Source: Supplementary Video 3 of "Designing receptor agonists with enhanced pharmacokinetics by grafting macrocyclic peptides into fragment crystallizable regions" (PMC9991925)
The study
The authors insert Met-binding macrocyclic peptides into surface loops of the human IgG1 Fc fragment, and test how the resulting proteins act on the receptor tyrosine kinase Met.

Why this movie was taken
It is part of a single-molecule look at how one grafted protein, Fc(aMD4)B3 (peptide aMD4 in Fc loop B3), engages Met. The sample is purified protein, not cells: human Met ectodomain (a Sema domain plus IPT stalk domains) mixed with Fc(aMD4)B3, crosslinked with BS3 and isolated by size exclusion chromatography as a complex of two Met ectodomains to one Fc(aMD4)B3. It was imaged by high-speed atomic force microscopy in tapping mode, on silane-treated mica in buffer at room temperature. There is no fluorescent label: colour reports height only, from black (low) to white (high), so it does not tell the proteins apart. Single panel; the printed clock runs from 0.0 to 44.1 s, about 0.3 s per frame. Scale bar 20 nm.

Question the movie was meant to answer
What shape does the complex have, how are its parts arranged, and do they move relative to one another over time?

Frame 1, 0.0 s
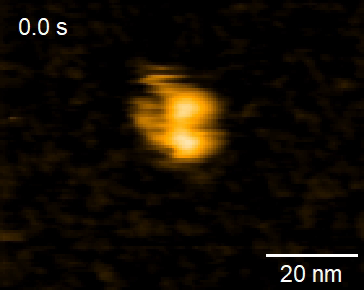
Met is a receptor tyrosine kinase whose natural ligand, HGF, is known to activate it by bringing receptors together so that their intracellular kinases phosphorylate each other. Each Met ectodomain carries a bulky Sema domain, a β-propeller that HGF binds, on a slender stalk of IPT domains. The Fc is a homodimer, so Fc(aMD4)B3 displays two copies of the Met-binding peptide and can in principle hold two receptors at once. It need not grip Met where HGF does: the free peptide does not inhibit HGF-dependent Met activation (PMC7662982), and a sister peptide, aMD5, needs the IPT3–IPT4 part of the stalk to bind (PMC6220203). Here the membrane and kinases are absent, so the movie can test the geometry and flexibility of this bridge, but not signalling.

At the start the complex sits as one compact particle, roughly 20 nm across. Two tall globular domains lie side by side, their peaks about 7 nm apart, and a lower, thinner part flanks them on one side. In the paper's movie of Met ectodomain alone, one tall head carries a low, bending tail, so the tall pair are probably the two Sema domains and the flank a stalk, but height cannot exclude the Fc being one of the peaks. The lower part is broken into streaks that shift between scan lines, which suggests it is loosely held to the mica and moving within a single scan, although unstable tip contact could look similar. BS3 crosslinks may also restrict some motions.

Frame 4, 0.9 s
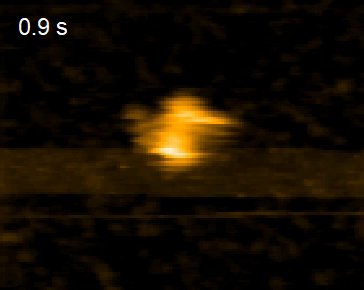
The complex is flexing as a unit: its parts change height and outline within a second, but none leaves. Both tall domains keep their places for the first third of a second. One then loses height while its neighbour stays tall, so the even pair becomes lopsided. That domain has probably tilted or settled closer to the mica, pivoting on a flexible stalk or on the peptide-bearing Fc loop, since a folded β-propeller is unlikely to shrink this fast; a push from the tip could do the same.

The low flank, at first an arc, now ends in a small knob about 10 nm from the lowered domain. It persists over two scans, which favours a real mobile part, perhaps a stalk end or an Fc lobe, over tip noise alone. By 0.9 s both domains are streaked, but a baseline jump crosses the taller one, so its extra height is not evidence of movement. Because BS3 links the parts, their staying together says little about binding strength.

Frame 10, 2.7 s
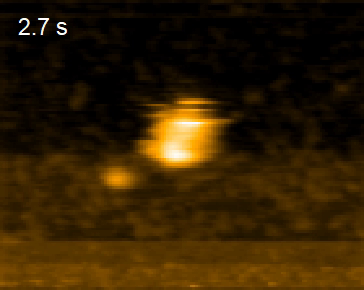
The complex keeps its core together while one peripheral part swings widely around it. The small knob stays beside the previously lowered domain until 1.2 s. By 1.5 s it has moved out about 8 nm on a thin, low bridge, and by 2.1 s it lies beyond the other tall domain, already across a nearly dark gap. It then edges outward, ending roughly 16 nm from where it was at 1.2 s. It is lost at 1.8 s, probably because it moved during the scan.

The bridge suggests a small domain on a flexible linker, which fits the end of a Met IPT stalk better than an Fc lobe: in the paper's movie of Met ectodomain alone, the low tail bends freely, while the Fc alone is a compact pair of lobes without such an arm. By 2.4–2.7 s no link is visible. A thin mobile tether could escape the tip, and the tail of Met alone can also look broken off for a scan, though detachment is possible. Adhesion to mica probably slows this thermal motion, so its speed is not that in solution.

The lowered domain is tall again by 1.5 s, on a flat baseline, which supports reversible tilting over unfolding. The two tall domains remain adjacent, despite a brief stretching of the body at 2.1 s.

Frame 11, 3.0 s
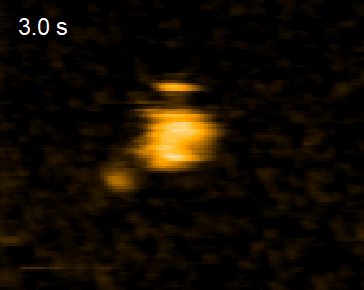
The complex seems to send out a second mobile part, on the side of the core opposite the small knob. A short segment appears there, beyond the nearer tall domain and joined to it by faint, low material. It is cut off after only a few scan lines, so the part probably moved out of the tip's path within milliseconds, although a brief sticking of the tip could do the same.

The knob has barely moved since 2.7 s, so the new segment is probably a separate piece. Two mobile parts on opposite sides would fit the stalk ends of two Met ectodomains held by one Fc, but one scan cannot establish this. A faint haze now lies between knob and core, which slightly favours a tether over detachment.

The two tall domains stay side by side. Their lower apparent height is partly the baseline levelling out, so it is not evidence of tilting.

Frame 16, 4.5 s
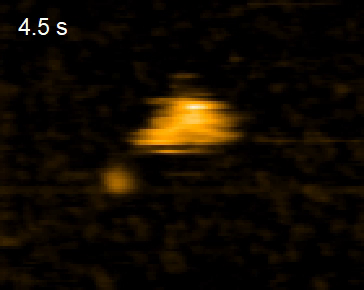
The complex's core keeps reshaping while the small knob stays parked, probably because the knob adheres to the mica. Its fixed position rules out drift, so the core's changes are its own, though the tip may be nudging it. The core lengthens, rounds up with two tall domains, then spreads sideways. By 4.5 s its knob-side edge has drawn back and only one peak, on the far side, stands out. The abrupt cut-off there suggests that the knob-side domain shifted or tilted mid-scan. Its extra height at 4.2 s coincides with a baseline jump, so it is not evidence of movement.

The second mobile part looks more real: at 3.3 s the core has a lower lobe on that side, and a faint segment reappears there at 4.5 s. It is probably another flexible arm, perhaps a Met stalk, that folds in and out.

The core reaches towards the knob at 3.3 s, but the gap is wider and without a visible link by 4.5 s. A long, slack tether or detachment would both fit.

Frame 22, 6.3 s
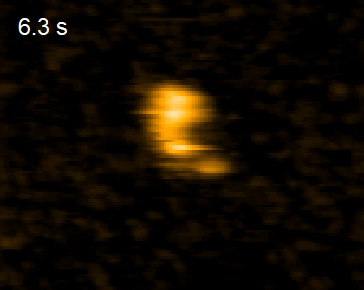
The complex's low knob has probably let go of the mica and swung back against the core. It stays parked through 6.0 s, then within one scan its spot is empty, and a similarly low knob sits beyond the opposite side of the core's near end, joined by a faint bridge. This jump, about as long as the core itself, fits stick-and-release of a domain on a flexible tether, perhaps a Met stalk end, and weakens the detachment reading. Loss of the knob while the second mobile part unfolded there would look the same.

Before this, the core opens and closes. At 4.8 and 5.4 s two tall domains stand apart, joined by a lower neck; by 6.0 s they have merged around one peak, and at 6.3 s the core is a curved column. The far domain's extra height at 5.4 s, on a nearly flat baseline, suggests tilting or stacking. A streaky side arm at 5.1 and 5.7 s implies another mobile segment, though the tip may be dragging it.

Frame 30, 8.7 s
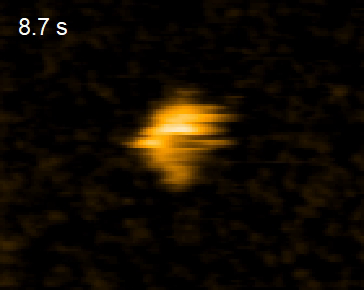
The complex now keeps its low knob on a short leash at one end of the core, which strengthens the tether reading. The knob holds its new place through 6.6 s, but at 6.9 s that spot is empty and a taller lobe is pressed against the core's end, so the knob has probably folded in. By 7.2 s a low knob stands several nanometres out again, across a faint neck. By 7.5 s it is continuous with the core, and through 8.7 s it stays close as a low lobe that shifts a few nanometres from side to side. Going in, out and back like this fits a small domain on a flexible linker, probably a Met stalk end. Whether it is the knob that was parked earlier or the second mobile part remains open, although the old site stays empty.

The core's two tall domains reappear, set obliquely, at 6.9, 7.2 and 8.4 s, so their earlier merging was reversible. The near domain's great height at 6.6 s coincides with a baseline jump. By 8.7 s the core's edges are ragged from line to line, probably because side segments move during the scan, though tip dragging could contribute.

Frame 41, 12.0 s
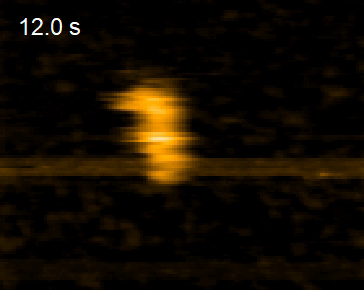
The complex first stretches its low knob out on a neck, then draws it back and pivots the core. At 9.3 and 9.9 s a low, narrow neck joins knob and core, the most direct sign so far of a flexible tether, probably part of a Met stalk. At 9.6 s the neck is nearly lost for one scan and then returns, so a dark gap need not mean a break. From 10.2 s the neck shortens, and by about 10.5–11 s the knob has moved 3–4 nm towards the core and become a taller lobe against it. The lobe probably sticks to the mica, because it shifts little compared with the core.

Through 11.7 s the large domains stay obliquely side by side, when two can be told apart, and trade height. The far one dominates at 9.3 and 9.9 s, the near one is the taller at 11.4 s, on a nearly flat baseline, and the far one leads again at 11.7 s, which fits reversible tilting. Then, within a single 0.3 s scan, the core swings into a column above the knob at 12.0 s, vacating one flank, with a streaky arm bent out at its far end. Thermal motion could do this, as could a tip push. A baseline jump exaggerates height at the knob end, so its merging with the core is uncertain.

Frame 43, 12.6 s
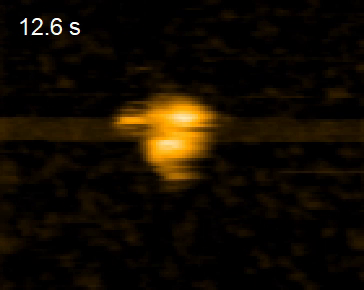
The complex folds back from its stretched column into a compact pair of domains, so the extension was a reversible flex, not the start of disassembly. At 12.3 s the column kinks sideways at mid-length, and its offset halves suggest that the near domain shifted during the scan. By 12.6 s the far domain has moved in and two tall domains again lie obliquely side by side. The near peak rises just outside the baseline jump and is truly tall, but the jump exaggerates the far one.

The low knob barely moves, consistent with its role as an anchor. On the flat baseline at 12.3 s it stands apart from the core across a lower neck, so its apparent merging at 12.0 s was probably not real.

The side arm on the far domain persists through all three scans, narrowing by 12.6 s, which argues against a single tip slip. Two low appendages, one on each large domain, fit two Met stalks, though an Fc lobe could be either one.

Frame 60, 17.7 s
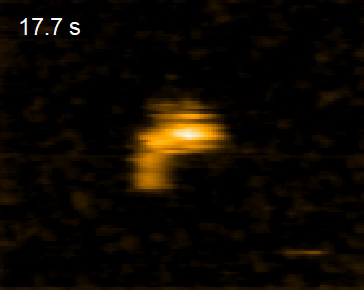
The complex bends like a jointed chain around its low knob, which has re-anchored. The knob steps about 5 nm sideways by 13.5 s, leaving a nearly dark gap to the core. By 13.8 s a low neck joins them again, and the link can be followed in most later scans, so the gap was not a detachment. The knob then stays within 1–2 nm of this site through 17.7 s while everything else moves.

The opposite end is freer. It leans to one side at 13.5 and 14.4 s, is drawn into a compact body at 14.7 s, and at 15.0 s a low piece lies on the other side and the outermost lines are streaked; by 15.3 s it is back over the column. This is probably a mobile arm swinging, with some tip dragging possible.

At 16.8 s the core folds into a chevron with a very tall middle, on a nearly flat baseline, so domains have probably tilted up or stacked. It reopens into a column by 17.1 s. By 17.7 s one tall domain dominates, the far end is low and streaky, and a continuous low limb reaches the knob's site. The limb could be an extended Met stalk, although a flattened domain or Fc lobe would look similar.

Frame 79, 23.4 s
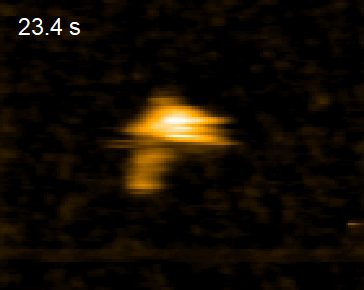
The complex keeps one low limb on the mica while the rest pivots around its upper end. The limb's foot moves only a few nanometres throughout, so it probably adheres to the surface and anchors the complex. From 21.3 s the limb often shows two lobes about 6 nm apart, more like a chain of small domains than one compact Fc lobe, and this fits a Met IPT stalk. The earlier "knob" may have been only the end of this limb.

Above it, the core rises into a column at 18.6 s, then folds sideways into a hook by 18.9–19.5 s, its tall domain now off to one side. At 20.7 s the core breaks into two tall streaked bodies about 6 nm apart, and at 21.0 s its far part stands out across a dark cleft before rejoining by 21.3 s; parts probably moved during these scans, with or without a push from the tip. A streaky arm opposite the tall domain, visible at 20.4 s, is gone by 21.3 s and back from 21.6 to 22.5 s, so it is probably a real segment that folds in and out. A second Met stalk would fit, though the arm could be Fc.

By 23.4 s the arm has largely blurred into the core, and streaks spread both ways just above the limb. This suggests movement at a flexible joint, although tip dragging could contribute. The Fc itself remains unidentified.

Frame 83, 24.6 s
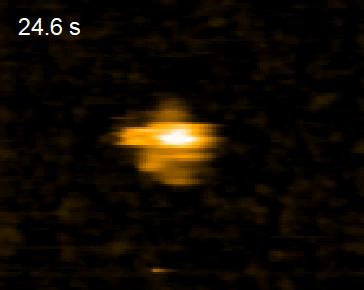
The complex's low limb loses its fixed footing and swings beneath the tall part of the core, so its hold on the mica is weak and intermittent. Its foot shifts in short steps at 23.7, 24.0 and 24.6 s, by about a third of the complex's length in all. The tall domain hardly moves sideways meanwhile, which rules out drift. The limb's slant has reversed by 24.3 s, as if it pivoted about its joint with the core. This fits thermal motion of a flexible Met stalk, though the tip may be pushing it.

The opposite arm did not merge for good: it stands out again from 24.0 s, splits into streaks at 24.3 s and is blunt by 24.6 s, so it is probably still mobile. A third low lobe persists at the far end. Two stalks plus part of the Fc could explain three appendages, but a lowered Sema domain could also be one. Abrupt edges around the tall band at 24.6 s suggest movement within the scan.

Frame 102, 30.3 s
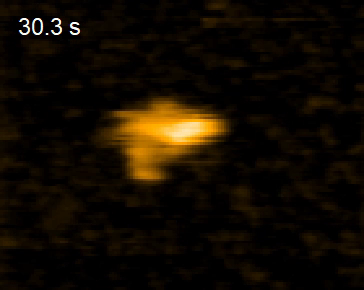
The complex flexes strongly at first, then pauses in a three-part posture before its limb stretches out. At 24.9 s the limb is again a low chain reaching out below the core. By 25.2–25.5 s the core opens into a hook: two tall domains lie side by side, 9–10 nm apart at 25.5 s, and the limb runs from the one on its own side and curls back beneath the core. This fits one Met ectodomain, a Sema domain on a bent stalk, as the ectodomain alone also curls in the paper's control movie, though an Fc lobe could be part of it.

By 26.4 s the foot has moved back a few nanometres, and streaks between it and the tall domain suggest that parts moved during the scan, perhaps helped by the tip.

From 27.6 to 29.4 s the tall domain, low limb and far lobe keep roughly the same layout, so the flexible complex can pause, probably while the limb holds the mica. The extra height at 29.4 s coincides with a raised baseline and is not evidence of tilting. Then, at 29.7 and 30.0 s, the limb's end steps out a few nanometres as a separate bead, with a second lobe between it and the core at 30.0 s. By 30.3 s it is drawn in and continuous again, so the stretch was reversible, as expected of a stalk bending between domains. Three main parts could be two receptors and one Fc, but height cannot assign them.

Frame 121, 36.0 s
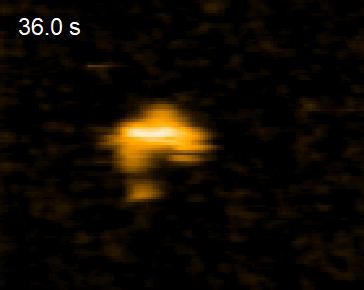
The complex repeatedly unfolds its low limb, which again behaves like a string of domains rather than one rigid piece. At 31.2 s everything is drawn into a compact wedge, but by 33.0 s the limb extends again. At 33.9 s its end stands off as a bead on a faint neck, at 34.2 s it is drawn back, and at 34.5 s it lies beyond a nearly dark gap. The neck is visible again at 34.8 and 35.1 s, and at 36.0 s the gap is nearly dark once more, with a stub still on the core. The link thus comes and goes from scan to scan while the bead stays within a few nanometres, so a thin tether is more likely than repeated breakage. Since the limb became a knob as it stretched, the earlier knob was probably the limb's end too. This fits a Met IPT stalk bending between domains; a tethered Fc lobe is less likely but possible.

The core pivots as well. Its long axis reverses slant between 31.5 and 32.4 s, when two tall peaks about 6 nm apart reappear. By 36.0 s, on a flat baseline, the greatest height has passed to the limb's side, consistent with tilting. The opposite flank is lower and streaked, probably from motion during the scan or tip dragging.

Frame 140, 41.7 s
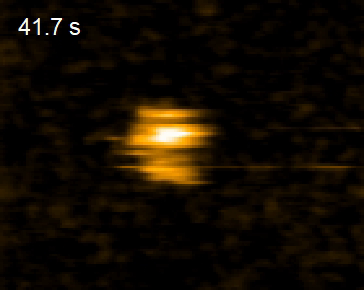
The complex refolds and re-extends its low limb, so the near-dark gap at 36.0 s was not a break. By 36.3 s the bead is drawn in and continuous with the core. At 39.0 s it juts outward as a knob, and by 39.9 s the limb is a straight chain of two lobes, still a stem with a broader foot at 40.8 s. This fits a Met stalk bending between IPT domains.

The tall domains see-saw meanwhile: the limb-side peak is matched by its neighbour at 37.8 s, and by 39.9 s, with little baseline offset there, only the neighbour stands out, consistent with reversible tilting. At 40.8 s the core is a crossbar with a low arm and a third lobe; the arm may be the lowered domain or another segment.

The largest step comes at 41.1 s: within one scan the stem's old site empties, and a short lobe lies beneath the tall domain instead, its centre about 10 nm away. The tall domain has hardly moved, so drift cannot explain it. The foot probably lost its hold on the mica and the limb swung or folded under, though the tip may have pushed it. The crossbar arm is drawn in after that, by 41.4–41.7 s. Dark bands and streaks at 41.7 s suggest movement during the scan, though unstable tip contact could contribute.

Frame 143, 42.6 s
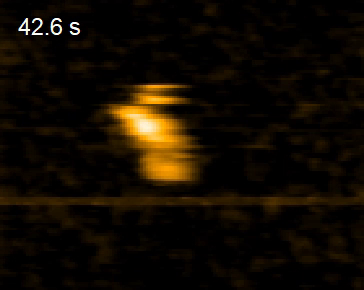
The complex re-extends its low limb and then folds it again within a second, so its folding beneath the core was another reversible bend. By 42.0 s the limb is a narrow stem below the core. At 42.3 s it is broader and its end curls back like a hook, and by 42.6 s it has shortened into one rounded lobe, still joined to the core. This fits a Met stalk bending at several joints, though a mobile Fc lobe could contribute.

The core pivots at the same time. Its tallest point moves by 6–7 nm, about a third of the complex's length, to the opposite flank by 42.3 s, where the core had been only about half as high, then returns partway. The old peak's site loses height in the same scan. The baseline is level across the complex, so one domain probably rose as its neighbour lowered, or the pair rotated together.

At 42.6 s the far end breaks into two sideways-offset streaks, probably because a mobile segment or the core shifted mid-scan, perhaps pushed by the tip. The parts still stay together, as the crosslinks would ensure.

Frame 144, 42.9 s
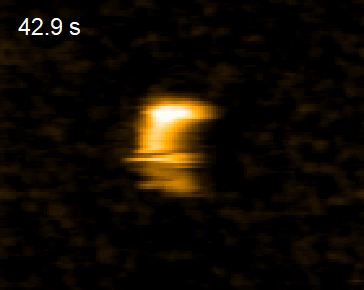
The complex changes shape again within one scan, and its greatest height passes from the middle of the core to the far end. That end was two offset streaks at 42.6 s and is now a tall bar, so the streaks probably caught a domain in motion. The baseline looks level here, so the height is probably real: a domain, perhaps a Sema, has tilted up or partly stacked on its neighbour. The bar's side extension stops abruptly after a few scan lines, as if it moved mid-scan, so it may not be a fixed arm.

Below the bar, a column of intermediate height leads to the low limb. Streaks where they meet again suggest a flexible joint, probably between the core and a Met stalk, though tip dragging could contribute. The limb's rounded end has shifted by a few nanometres but stays joined. Because the whole complex may have slid slightly on the mica, this small shift alone does not show re-extension.

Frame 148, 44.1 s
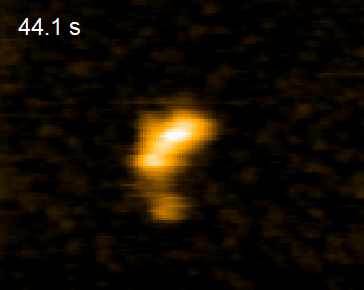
The complex separates again into two tall domains and stretches out its low limb. At 42.9 s most height lay in one bar; by 43.2 s a second, streaky peak appears nearer the limb. At 43.5 s the two are stacked in a column only about 5 nm apart, and from 43.8 s they lie obliquely, about 7 nm apart and joined by tall material. This fits two Sema domains returning to a side-by-side arrangement, though either could be Fc. The bar's side extension recurs, so it was probably part of the far domain rather than only a mid-scan jump.

The limb first kinks into two low lobes, then ends in a bead to one side at 43.8 s. By 44.1 s the bead lies back beneath the core, about 9 nm away and farther out, on a faint neck. The tall peaks move by less than 3 nm during this step, so sliding of the whole complex cannot explain it; a Met stalk bending between IPT domains can, as could a tethered Fc lobe or a tip push.

The movie thus ends with a crosslinked but highly flexible assembly, its parts still not directly identified.

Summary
Fc(aMD4)B3 carries two copies of a Met-binding peptide, so one Fc can hold two Met ectodomains and could stand in for HGF as a bridge, though not necessarily by gripping Met where HGF does. Without membrane or kinases, the movie tests the bridge's geometry and motion, not signalling. The complex begins as a compact particle with two tall domains, probably Sema, and a lower flank (0.0 s). From 1.5 s a low knob swings out, ending about 16 nm from its start. It stays parked, apparently detached, until 6.0 s, then its spot empties and a knob appears at another end of the core, consistent with sticking and release on a tether. Necks that vanish and return (9.3–9.9 and 13.5–13.8 s) and a continuous limb at 17.7 s support that tether. The core meanwhile pivots, folds, breaks into two streaked bodies (20.7–21.0 s) and reopens. The limb's foot holds, then slips (23.7–24.6 s), and the layout pauses from about 27.6 to 29.4 s. The limb later stretches into beads (29.7–30.0, 33.9–36.0 s), swings or folds beneath the core in one scan (41.1 s) and keeps refolding through 44.1 s. Thermal motion probably drives this, modified by mica adhesion and perhaps the tip.

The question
The movie answers this partly. Motion is the clearest answer: the parts move relative to one another within fractions of a second, and often reversibly (6.0–6.3, 29.4–30.3, 34.2–36.3 and 43.8–44.1 s). The shape is a changeable core, often with two adjacent tall domains (0.0, 7.2, 44.1 s), plus a low, jointed limb (17.7, 36.0, 44.1 s) and sometimes another arm (20.4, 21.6–22.5 s). The paper's other movies help: Met ectodomain alone is one tall head with a low, bending tail that can look broken for a scan, whereas the Fc alone is a compact pair of lobes without such an arm. This fits two Sema domains and flexible stalks bridged by one Fc, with the limb probably a stalk. A companion movie of the same complex, described as having the stalks attached, has a fuller outline and mostly lacks a separate limb. However, height alone cannot identify the Fc, show where it sits or prove which parts are stalks. Adhesion, tip forces and BS3 make the true speed and range uncertain, and this is one molecule.

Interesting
1. The two tall domains lie about 7 nm apart at both 0.0 and 44.1 s, but between them the spacing varies: mostly 4–9 nm when two peaks can be resolved, and about 11 nm at 4.8 and 5.4 s. The bridge may keep the Sema domains close without fixing one pairing. Confidence is low to moderate, because BS3 could impose the limit and the Fc could be one peak. Measure distances in many complexes with gentler or no crosslinking, and by cryo-EM.

2. The limb bends at several places and beads out (29.7–30.0, 33.9–36.0, 42.0–44.1 s), much as the tail of Met alone bends. If it is a Met stalk, joints between IPT domains could let differently shaped ligands bring the membrane-proximal ends together; in Met–HGF cryo-EM, IPT3 and IPT4 were unresolved, presumably through flexibility (PMC8249616). Confidence in bending is fairly high, in identity moderate. Compare Met lacking IPT domains, or tag the stalk's end; then test stiffened stalks for Met phosphorylation in cells.

3. Height passes between the tall domains (9.3–11.7, 37.8–39.9 s), perhaps because they tilt. The joint is unknown. The sister peptide aMD5 needs IPT3–IPT4 to bind Met (PMC6220203), so if aMD4 does too, the Fc would grip the stalks, and the Sema domains would pivot on their own stalks rather than on the grafted loop. Confidence is low, since stacking or tip force could explain it. Vary tip force, and map aMD4 binding with truncated Met.

